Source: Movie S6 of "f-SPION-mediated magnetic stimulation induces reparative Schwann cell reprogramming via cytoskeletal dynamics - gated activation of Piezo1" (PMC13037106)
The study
The authors make magnetic iron oxide particles (f-SPIONs) carrying phalloidin, intended to bind the actin cytoskeleton, load them into cultured rat Schwann cells (RSC96 line), and apply a gradient magnetic field (GMF) to pull on them. They test how Schwann cells respond to this mechanical force.

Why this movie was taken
It compares intracellular calcium in the four basic conditions. Cells are loaded with Fluo-4 AM (green, brighter when cytosolic calcium rises) and filmed live by confocal microscopy. Layout: top left, untreated (Normal); top right, particles plus field (f-SPIONs+GMF); bottom left, particles only (f-SPIONs); bottom right, field only (GMF). Stated duration 650 s, one frame every 2.16 s; the first 50 s are baseline, and field exposure starts after that where applied. No clock is visible in the first and last frames; the file may contain repeated or held frames. Scale bars 50 µm. Pale boxes and short white arrows are author annotations; yellow arrows, where present, give the field direction.

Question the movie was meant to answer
Does Schwann cell calcium signal change over time, and does this differ between the four conditions?

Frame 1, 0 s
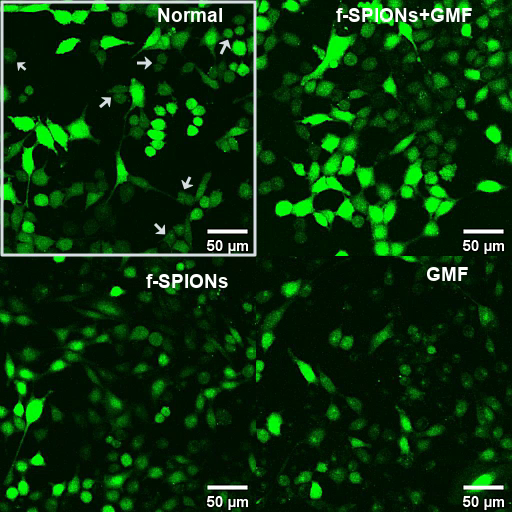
These are RSC96 cells, a line derived from the Schwann cells that ensheathe peripheral axons. A resting cell normally keeps cytosolic calcium near 100 nM by pumping it out across the plasma membrane and into the endoplasmic reticulum, so opening channels in either membrane can raise it within seconds. Schwann cells from other sources are reported to carry functional Piezo1 (PMC10602140, a preprint) and TRPV4 (PMC7695724), channels that mechanical stimuli can open, and cortical actin helps set the tension they sense. The experiment asks whether pulling on that actin, through phalloidin-bearing particles in a field gradient, triggers calcium signals; particles alone and field alone test each ingredient without the intended pull.

The boxed untreated cells are at the start of their recording. The other three populations carry no box or field arrow, so their stage is not stated and they cannot be assumed to be at baseline. In every condition, strongly fluorescent cells sit beside faint ones. Some cells are spindle-shaped with long thin processes, as is typical of Schwann cells, while many are rounded, probably less spread or loosely attached. The particles-plus-field cells include a bright cluster, whereas the arrowed untreated cells are dim. Fluo-4 is not ratiometric, so this spread may reflect dye loading and cell thickness as much as calcium. Each cell must therefore be judged against its own starting level; one frame cannot show whether calcium is steady.

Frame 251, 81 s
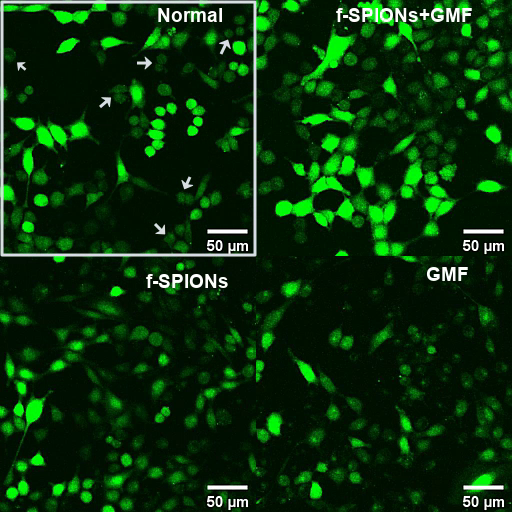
The untreated Schwann cells show no large calcium spike or spreading wave. Most hold their Fluo-4 signal for about the first 30 s, then drift gently down to a median of about 90% of the start by 81 s, as expected if resting influx and leak are roughly matched by the pumps. Several already faint cells fade more: the small rounded cells at the upper right arrow fall to about half. One unmarked rounded cell toward the lower left goes the other way, brightening by about a third between 30 and 45 s and staying there, and the cells at the two lower right arrows waver by up to 20% without a lasting gain. Small spontaneous calcium changes in single cells could explain these.

The thin processes of the spindle-shaped cells fade progressively and the spiky margins of the bright cluster become smoother, while most rounded bodies stay bright. Because flat, attached parts fade more than tall bodies, a small focus drift is a likely cause; simple bleaching would have begun at once, without the delay. Slight retraction of the processes or a modest calcium fall remains possible.

The other three populations look exactly the same throughout, without even the small fluctuations of live cells. They are probably held images while the boxed untreated panel plays, so their stillness at 81 s says nothing about the response to the field.

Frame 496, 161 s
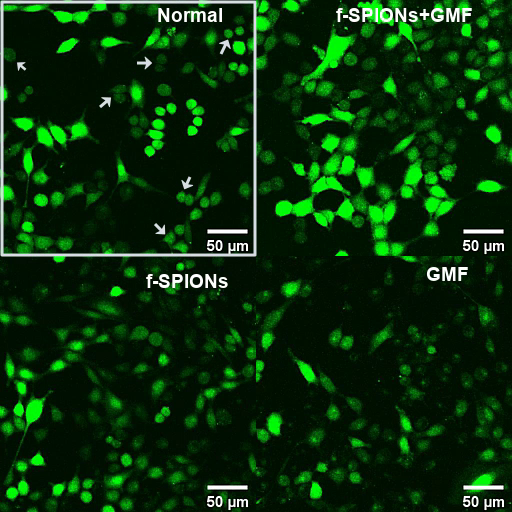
A subset of untreated Schwann cells now gains Fluo-4 signal while the population stays near 88% of its start. The small rounded cells at the upper right arrow, which had fallen to about half, and those at the two lower right arrows begin to brighten at about 105 s and reach most of their new level by 125 s. The first end some 20–25% above their start, the second 70–80% above. A few unmarked rounded cells toward the lower left rise by about a third over the same period. The cell at the upper left arrow gains about a quarter and partly falls back, cells at the other two arrows stay faint, and the brightest clusters barely change. Only 8 of 94 measurable cells end more than 25% above their start.

A sustained rise without a spike or travelling wave could reflect spontaneous calcium entry or store release that outpaces the pumps in a few cells. Yet separate cells rising almost together, with crisper outlines, suggest a shared cause. A focus shift toward taller, rounded cells probably contributes, and may explain it all. With no particles or field here, this sets the background against which any force response must stand out.

The other three populations remain held images and cannot yet be compared.

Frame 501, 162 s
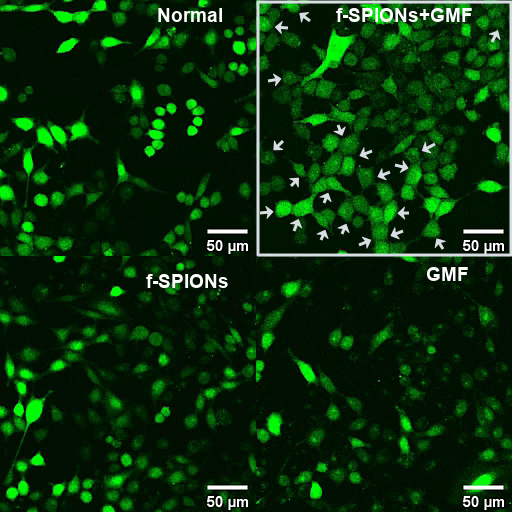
The particle-loaded cells now appear near their resting state, with moderate Fluo-4 signal in most cells, including the arrowed ones. No calcium collapse happened in this one second: the highlighted panel switches from a held image to live playback, probably starting at its own baseline before the field. The bright cluster in the held image therefore need not be a starting feature of these cells, because that image probably comes from later in their recording.

If so, the arrowed cells have a rise ahead of them, since they were much brighter in the held image. They also looked more compact there, with wider gaps, whereas now they are broader, more polygonal and closely packed. Calcium entry with actomyosin contraction could link brightening to compaction, but rounding or a focus shift could also brighten a cell by thickening the dye layer sampled. Many faint neighbours are clearer now, which supports some focus difference. Playback must show the order and timing relative to field onset.

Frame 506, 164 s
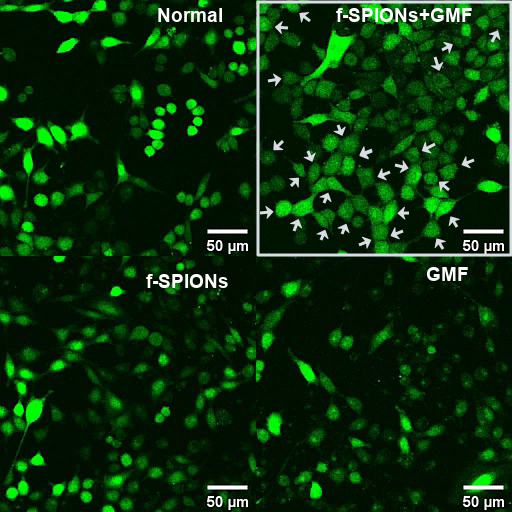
The particle-loaded cells hold their calcium steady over this second or two. Each cell keeps the same Fluo-4 level, outline and contacts with its neighbours, and any differences are no larger than pixel noise. The extra arrows pick out more cells, but those cells have not brightened, so the authors are probably marking in advance the cells they regard as responders.

These marked cells range from faint to fairly bright and are scattered through the sheet, so a later rise would not be confined to cells with one starting level. No field arrow is shown, so this is probably still baseline. The interval is too short to exclude slow drift, but it shows that carrying particles does not, in these cells, come with rapid calcium flickering at this moment.

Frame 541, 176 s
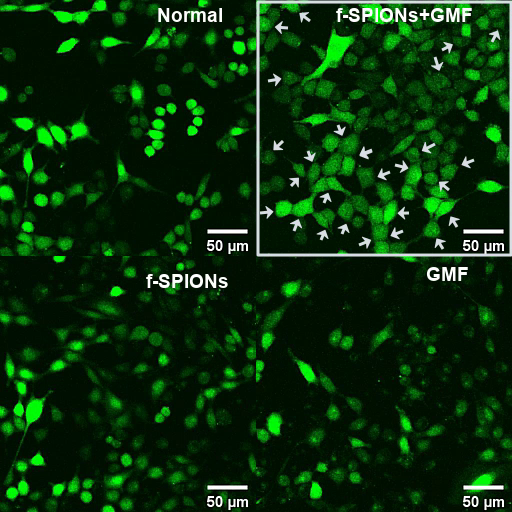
The particle-loaded Schwann cells are still at rest, with calcium influx and leak apparently balanced by the pumps. Arrowed cells and their neighbours keep nearly the same Fluo-4 level, with only small flickers that do not build up. No cell spikes, no wave crosses the contacts between cells, and the polygonal bodies and thin processes hold their shape. There is therefore no sign yet of channel opening or actomyosin contraction.

The label times probably understate real time: the untreated panel filled about a quarter of the stated 650 s, so if each panel replays a full recording, real time runs about four times faster than the labels. The untreated brightening would then have started about 420 s into its recording and taken over a minute, and this stretch would span most of the 50 s baseline, ending close to field onset. On that reading, particle loading alone leaves calcium stable for tens of seconds, giving a sound reference for any later rise.

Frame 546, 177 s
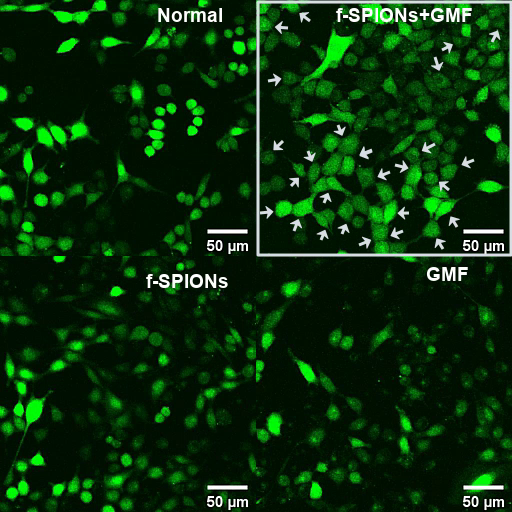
The particle-loaded Schwann cells remain at rest, with no calcium response starting over this step. Fluo-4 stays at the same level in the arrowed cells and their unmarked neighbours apart from fine-grained noise. The polygonal bodies, the thin processes and the contacts between cells keep their shape, so nothing suggests that actomyosin has begun to contract.

If this panel runs about four times faster than the labels, the step covers roughly 4 s and lies close to the end of the 50 s baseline, but no field arrow is displayed to confirm whether the pull has begun. If the field is still off, this is simply more stable baseline. If it has just come on, the cells show no immediate, synchronous opening of calcium channels large enough to detect, and any response must build more slowly. Stretch-gated channels such as Piezo can open within milliseconds in other cells, but force may take longer to build through the particles and actin.

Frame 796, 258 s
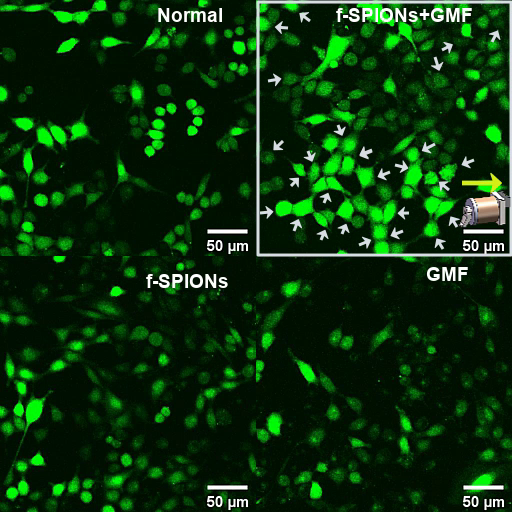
With the field marked as on from about 178 s, many particle-loaded Schwann cells show a staggered rise in Fluo-4 signal. Several lower-cluster cells are already 15–30% above baseline within about 10 s of the mark, others follow over the next minute, and by 256 s 38 of 113 measurable cells exceed their own baseline by more than 25%, against none before the field. Individual courses differ. One arrowed cell at the right of the lower left cluster creeps up until about 220 s, then reaches nearly three times baseline by 240 s; another, left of the magnet symbol, jumps only at about 250–258 s. With no wave crossing contacts, each cell probably responds separately as pulled actin tenses the membrane and calcium entry, perhaps with store release, outpaces the pumps. If playback is about fourfold, the group rise takes some four minutes, far slower than channel gating itself. Piezo1 often inactivates fast, but carries slowly inactivating current in some cells (PMC6128688), so it is not excluded.

Responding cells also look more compact, with wider gaps between them, which fits calcium-driven actomyosin contraction. However, shape and signal change together, so rounding may account for some of the brightening. Many cells farther up stay faint or dim, and several arrowed ones there barely change, so the response is uneven. The rise is more widespread than in untreated cells, but focus drift remains possible, and the single-ingredient controls have yet to play.

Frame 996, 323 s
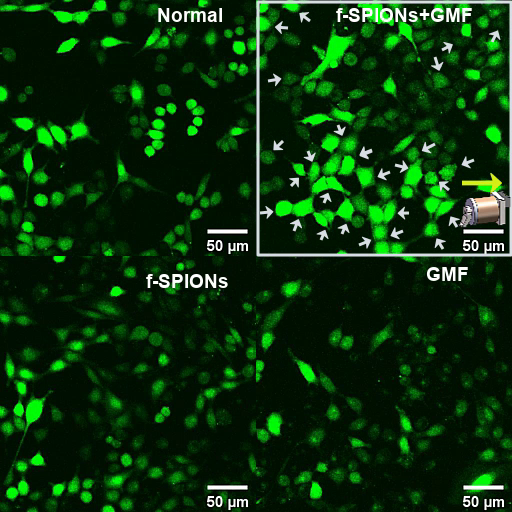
The particle-loaded Schwann cells have moved from rising calcium to an uneven plateau, with the average cell signal flat from 256 to 320 s while the field is marked as on. If this is calcium, it requires continued entry or leak that the pumps only balance at a higher level. About a tenth of the measured cells are now largely saturated, so further rises could be hidden.

On this plateau, individual cells fire separate transients. One arrowed cell left of the magnet symbol peaks at about 2.5 times baseline near 263 s and is back to baseline by about 280 s. An unmarked neighbour lower down, until then dimmer than at baseline, brightens from about 285 s to nearly twice baseline at 303 s and has almost returned by 322 s. The arrowed cell at the left edge then rises from about 308 s to more than 2.5 times baseline at 317 s and is already falling. At fourfold playback each lasts about one to three minutes, as expected if a burst of entry or store release is cleared by the pumps. Such independent changes are hard to explain by uniform focus drift, though local rounding could contribute.

Plateau and transients coexist, so the lasting rise describes the group, not every cell. The field of cells does not shift toward the magnet by even a micrometre, so any pull is too weak to displace the sheet, though it could still strain actin locally.

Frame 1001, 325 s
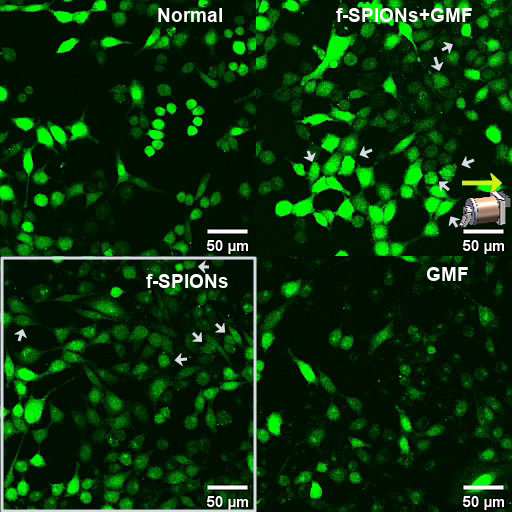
The Schwann cells carrying particles but no field now appear near rest, with moderate Fluo-4 signal and many intact thin processes. No sudden biological change happened here: playback has moved to this panel, and its earlier held image probably came from the end of the recording, as it seems to have for the particles-plus-field cells.

If so, that image previews what happens without pulling. Many faint cells will dim or disappear, thin processes will become harder to see, and the large bright cell at the lower left will look narrower, losing a long process toward its neighbours. The arrowed cells end up mixed, some brighter and others fainter. Since processes and faint cells are lost together, focus drift, as suspected in untreated cells, is a likely cause, although retraction could add to it.

This weakens my link between compaction and force-driven contraction, because similar narrowing may occur without a field. The widespread brightening remains the more distinctive feature of the pulled cells.

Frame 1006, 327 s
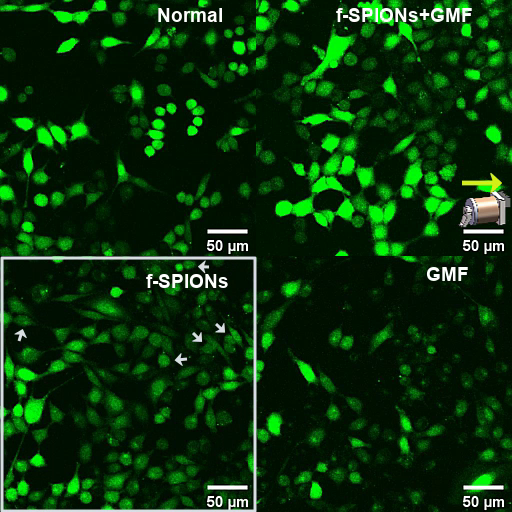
The Schwann cells carrying particles without a field stay at rest, with no calcium response beginning over this step. Their Fluo-4 signal keeps the same level in arrowed and unmarked cells apart from pixel noise, and the spindle-shaped bodies and long thin processes hold their shape. Influx and leak therefore still appear balanced by the pumps, as they did in the other particle-loaded cells before the field. If playback is about fourfold, the step covers only some 8 s, too short to rule out slow drift.

The pulled cells have not changed either: only their arrows have gone, and they are now probably held at their final state, so their stillness is not evidence of a continuing plateau. The first two recordings each took about 162 s of the movie, a quarter of 650 s, which supports the fourfold estimate. The useful test is whether these unpulled cells now brighten over the following minutes.

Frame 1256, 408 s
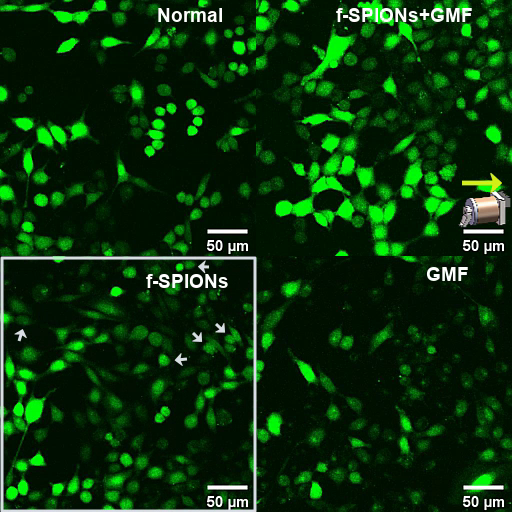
Without a magnetic pull, the particle-loaded Schwann cells show an early, modest brightening that does not last, unlike the rise in the pulled cells. From about 335 s roughly half the cells gain more than 15%, and a quarter gain more than 25%, mostly peaking between 340 and 375 s. The touching rounded pair near the centre gains most: one cell doubles between 359 and 373 s and the other gains about 40%. A smaller pair below rises by about 60%, and two arrowed cells toward the right by 25–35%, while the one at the far left arrow dims. These loosely timed gains, without a wave, could be spontaneous entry or store release, but with no field they cannot be a magnetic response.

Most cells then lose signal: by 406 s the median is 84% of its start and only 6 of 119 cells remain more than 25% above it, against about 34 of 113 pulled cells at the same stage. Spread, faint cells dim most, and the thin process from the large lower left cell toward its neighbours fades from view. Bodies sharpening as flat parts vanish fits focus drift, perhaps with some rounding or retraction; the large cell itself barely changes, but is partly saturated.

At fourfold playback this covers over five minutes. Particles alone therefore seem insufficient for the lasting response, but field alone is still untested here.

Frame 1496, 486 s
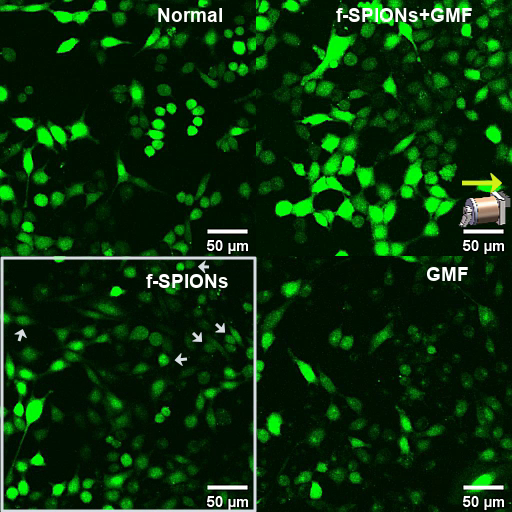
Without a pull, the particle-loaded Schwann cells finish with no population-wide calcium rise; most slowly lose Fluo-4 signal instead, to a median of about 68% of their start. In the touching rounded pair near the centre, one cell fades back to its starting level while the other falls from twice to about 1.5 times its start. The smaller pair below them also loses its gain. Pumps restoring calcium could explain part of this, but the general decline, which flattens late, could equally come from focus drift, dye loss or bleaching.

The cell at the far left arrow runs against this trend. It stays at about two thirds of its start until about 460 s, then doubles within some 20 s and ends about a quarter above its start, while one of the arrowed cells toward the right loses nearly half its signal. So late and steep a rise in one cell is hard to assign to bleaching, so a spontaneous calcium rise there is likely, though a local change of shape or focus could add to it. The large cell keeps its body shape and long lower process, which argues against general contraction.

This stretch should complete the roughly 650 s recording at fourfold playback. Only 3 of 119 cells end more than 25% above their start, so particles alone did not reproduce the broad brightening, leaving the field itself as the remaining control.

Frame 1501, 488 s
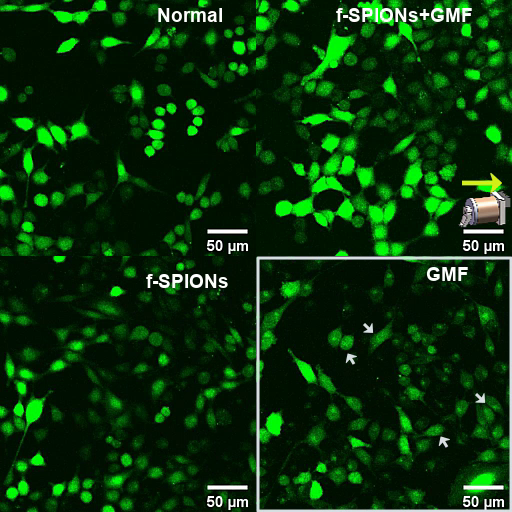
The field-only Schwann cells now appear near rest, with moderate Fluo-4 signal in most cells, intact spindle shapes and many thin processes. No sudden response occurred: playback has moved to this panel, with no field arrow yet, so this is probably baseline. The held image seen until now should be this population's final state. The particle-only recording supports that, because it ended looking like its own earlier held image.

If so, the field will not leave these cells broadly brighter. In the held image, arrowed cells at the right are dimmer, the arrowed spindle cell near the centre is narrower, many faint cells and processes are hard to see, and the wide flat margin of the large lower-right cell is fainter. Focus drift, dye loss or some retraction could explain this. Without particles, cells are only weakly magnetic, so little pull on actin is expected. Playback must still show whether calcium rises transiently, which two endpoints cannot exclude.

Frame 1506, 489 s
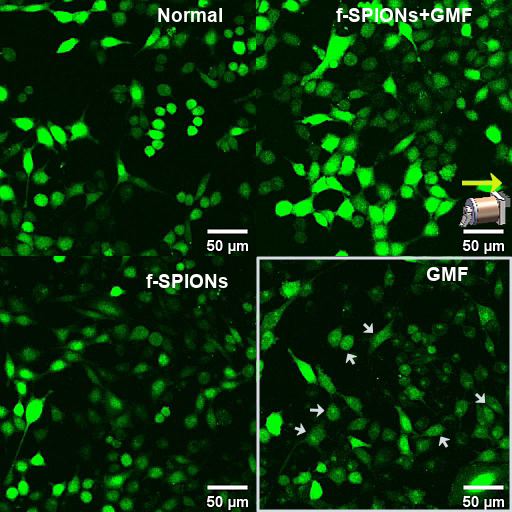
The field-only Schwann cells hold their calcium steady over this step, so resting influx and leak still appear balanced by the pumps. Fluo-4 in the arrowed cells and their neighbours differs only by pixel noise, and the spindle bodies, the touching pair and the thin processes keep their shape. Two more arrows now mark a compact cell and a broader one with a long process, but neither has brightened; the marks probably just pick out cells to follow.

No field arrow is shown, so this is probably still baseline. At fourfold playback the step covers only about 4 s, too little to exclude slow drift. It does give a starting level for the marked cells, which are faint to moderate and well below saturation, so a later rise should be detectable. The other three populations remain held images.

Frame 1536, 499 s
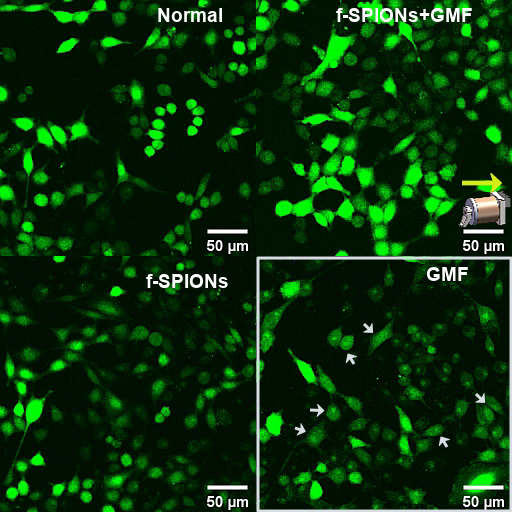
The field-only Schwann cells remain at rest, with calcium entry and leak still apparently matched by the pumps. Fluo-4 in the arrowed cells, including the touching pair and the spindle cell beside it, stays at its starting level apart from small flickers that do not build up. No cell spikes and no wave passes between neighbours, while cell bodies keep their positions and contacts.

The only possible trend is in the thinnest parts. The long process of the lower-left arrowed cell and the ragged edge of the spindle cell next to the brightest one look slightly fainter, without any change in overall cell shape. If real, this is probably the start of the focus drift or dye loss suspected in the other recordings.

At fourfold playback this stretch takes the recording close to the end of its 50 s baseline, and no field arrow has appeared. Any such fading would therefore probably precede the field rather than result from it.

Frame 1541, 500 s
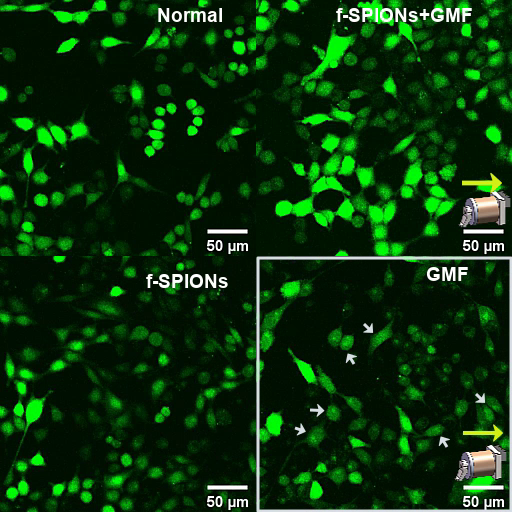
The field-only Schwann cells are now marked as exposed to the gradient field, and they show no immediate calcium response. Fluo-4 in the arrowed cells, the touching pair and their unmarked neighbours stays at its prior level apart from pixel noise, and spindle bodies, processes and contacts keep their shape. Switching on the field therefore does not, by itself, open enough calcium channels within these few seconds to give a detectable, synchronous rise. That is expected if cells without particles give the field almost nothing to grip, leaving actin and membrane tension unchanged.

The field mark appears about 12–13 s into this panel, which at fourfold playback matches the stated 50 s baseline and strengthens that time scale. Because the rise in the pulled cells built over minutes, this instant cannot yet separate the two conditions. The magnet drawing now hides the large lower-right cell and some neighbours, so they can no longer be followed fully.

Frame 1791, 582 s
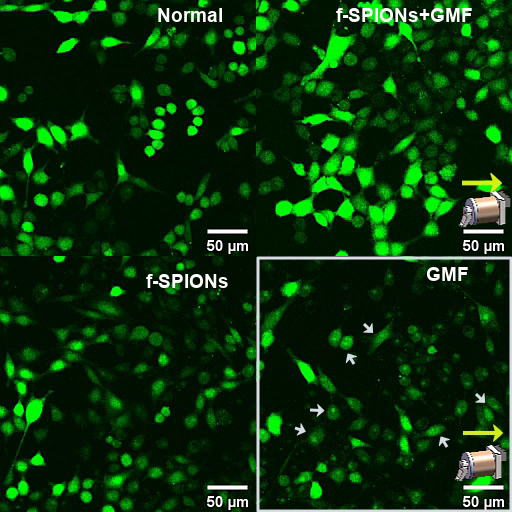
The field-only Schwann cells show small, temporary gains in a few cells after the field is marked on, but no widespread or lasting calcium rise. The compact cell at the right arrow starts to brighten within about 5 s of the mark, peaks nearly 60% above its start at about 521 s, and is back near its start by 582 s. One cell of the touching pair gains about 30%, and the arrowed spindle cell and the left arrowed cell about 20–25%, between 514 and 537 s, before falling back or below their start. The cell by the lower right arrow dips, then gains about 15% from 552 s, and the lower-left arrowed cell only dims. These could be brief calcium transients. However, only 6 of 94 cells gained more than 25% in this early period, and particle-only cells showed a comparable early rise with no field, so the field need not be the cause.

Most cells lose Fluo-4 signal meanwhile: the median is 80% of its start by 581 s, and no measured cell is then more than 25% above its start. Flat parts and the spindle cell's margins fade while compact bodies persist, which again fits focus drift with bleaching or dye loss, though slight retraction or a modest calcium fall is possible. At fourfold playback, this is about 380 s into the recording, the same stage at which many pulled cells had brightened. The field alone therefore does not reproduce that rise, probably because it needs particles to strain the actin.

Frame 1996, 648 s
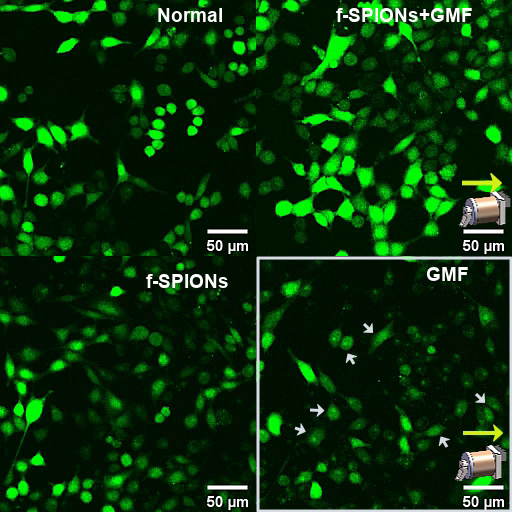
The field-only Schwann cells finish without a population-wide calcium response: most keep dimming slowly and then level off at about 68% of their starting Fluo-4 signal, with no wave between neighbours. The touching pair and the cell by the lower right arrow end 10–15% below their start, so their earlier gains did not last. The left arrowed cell recovers late, from about 70% back to its starting level after about 610 s, and the spindle cell partly does so, while the lower-left neighbour roughly holds. These late recoveries may be small spontaneous calcium changes, whereas focus drift, dye loss or bleaching could cover the general decline.

Playback also answers the question left open by the held image: no broad transient rise was hidden between the endpoints, only brief gains in a few cells.

With all four recordings now apparently complete, only particles plus field gave widespread, lasting brightening: 43 of 113 measurable cells ended more than 25% above their start, against 8 of 94 untreated, 3 of 119 with particles alone and none of 94 with field alone. This fits force on particle-bound actin raising calcium. The movie shows one field of view per condition and cannot identify the channels or stores, or fully separate calcium from rounding and focus changes.

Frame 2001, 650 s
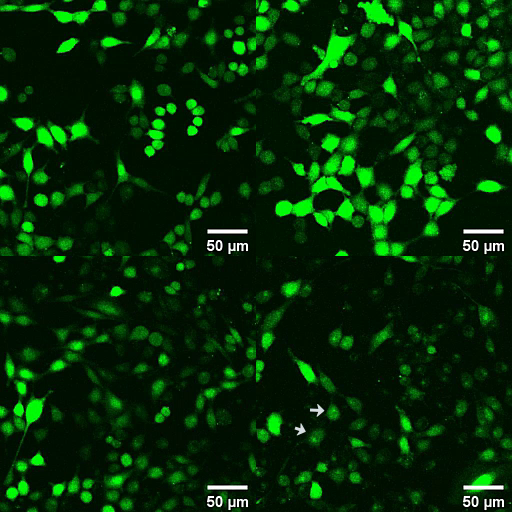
None of the four Schwann cell populations changes calcium over this last step. Fluo-4 levels, cell outlines and contacts stay the same apart from pixel noise. The condition names and field marks disappear together, so this is probably the end of the annotation and not the field switching off. It therefore cannot show whether calcium in the pulled cells would recover once force is released.

The uncovered cells add little to the case for a force response. In the pulled population, the strongly fluorescent spindle cell beside the lower cluster was already nearly as bright before the field, close to saturation, so it cannot be called a responder. The bright clump at the upper edge lay under the condition name and has no visible baseline. In the field-only population, the large lower-right cell keeps a bright centre and a faint flat margin, as expected if this spread cell has dimmed without retracting.

The end state alone is not proof, since untreated cells also include very bright ones. The evidence for a force response remains the widespread rise of the pulled cells from their own baseline.

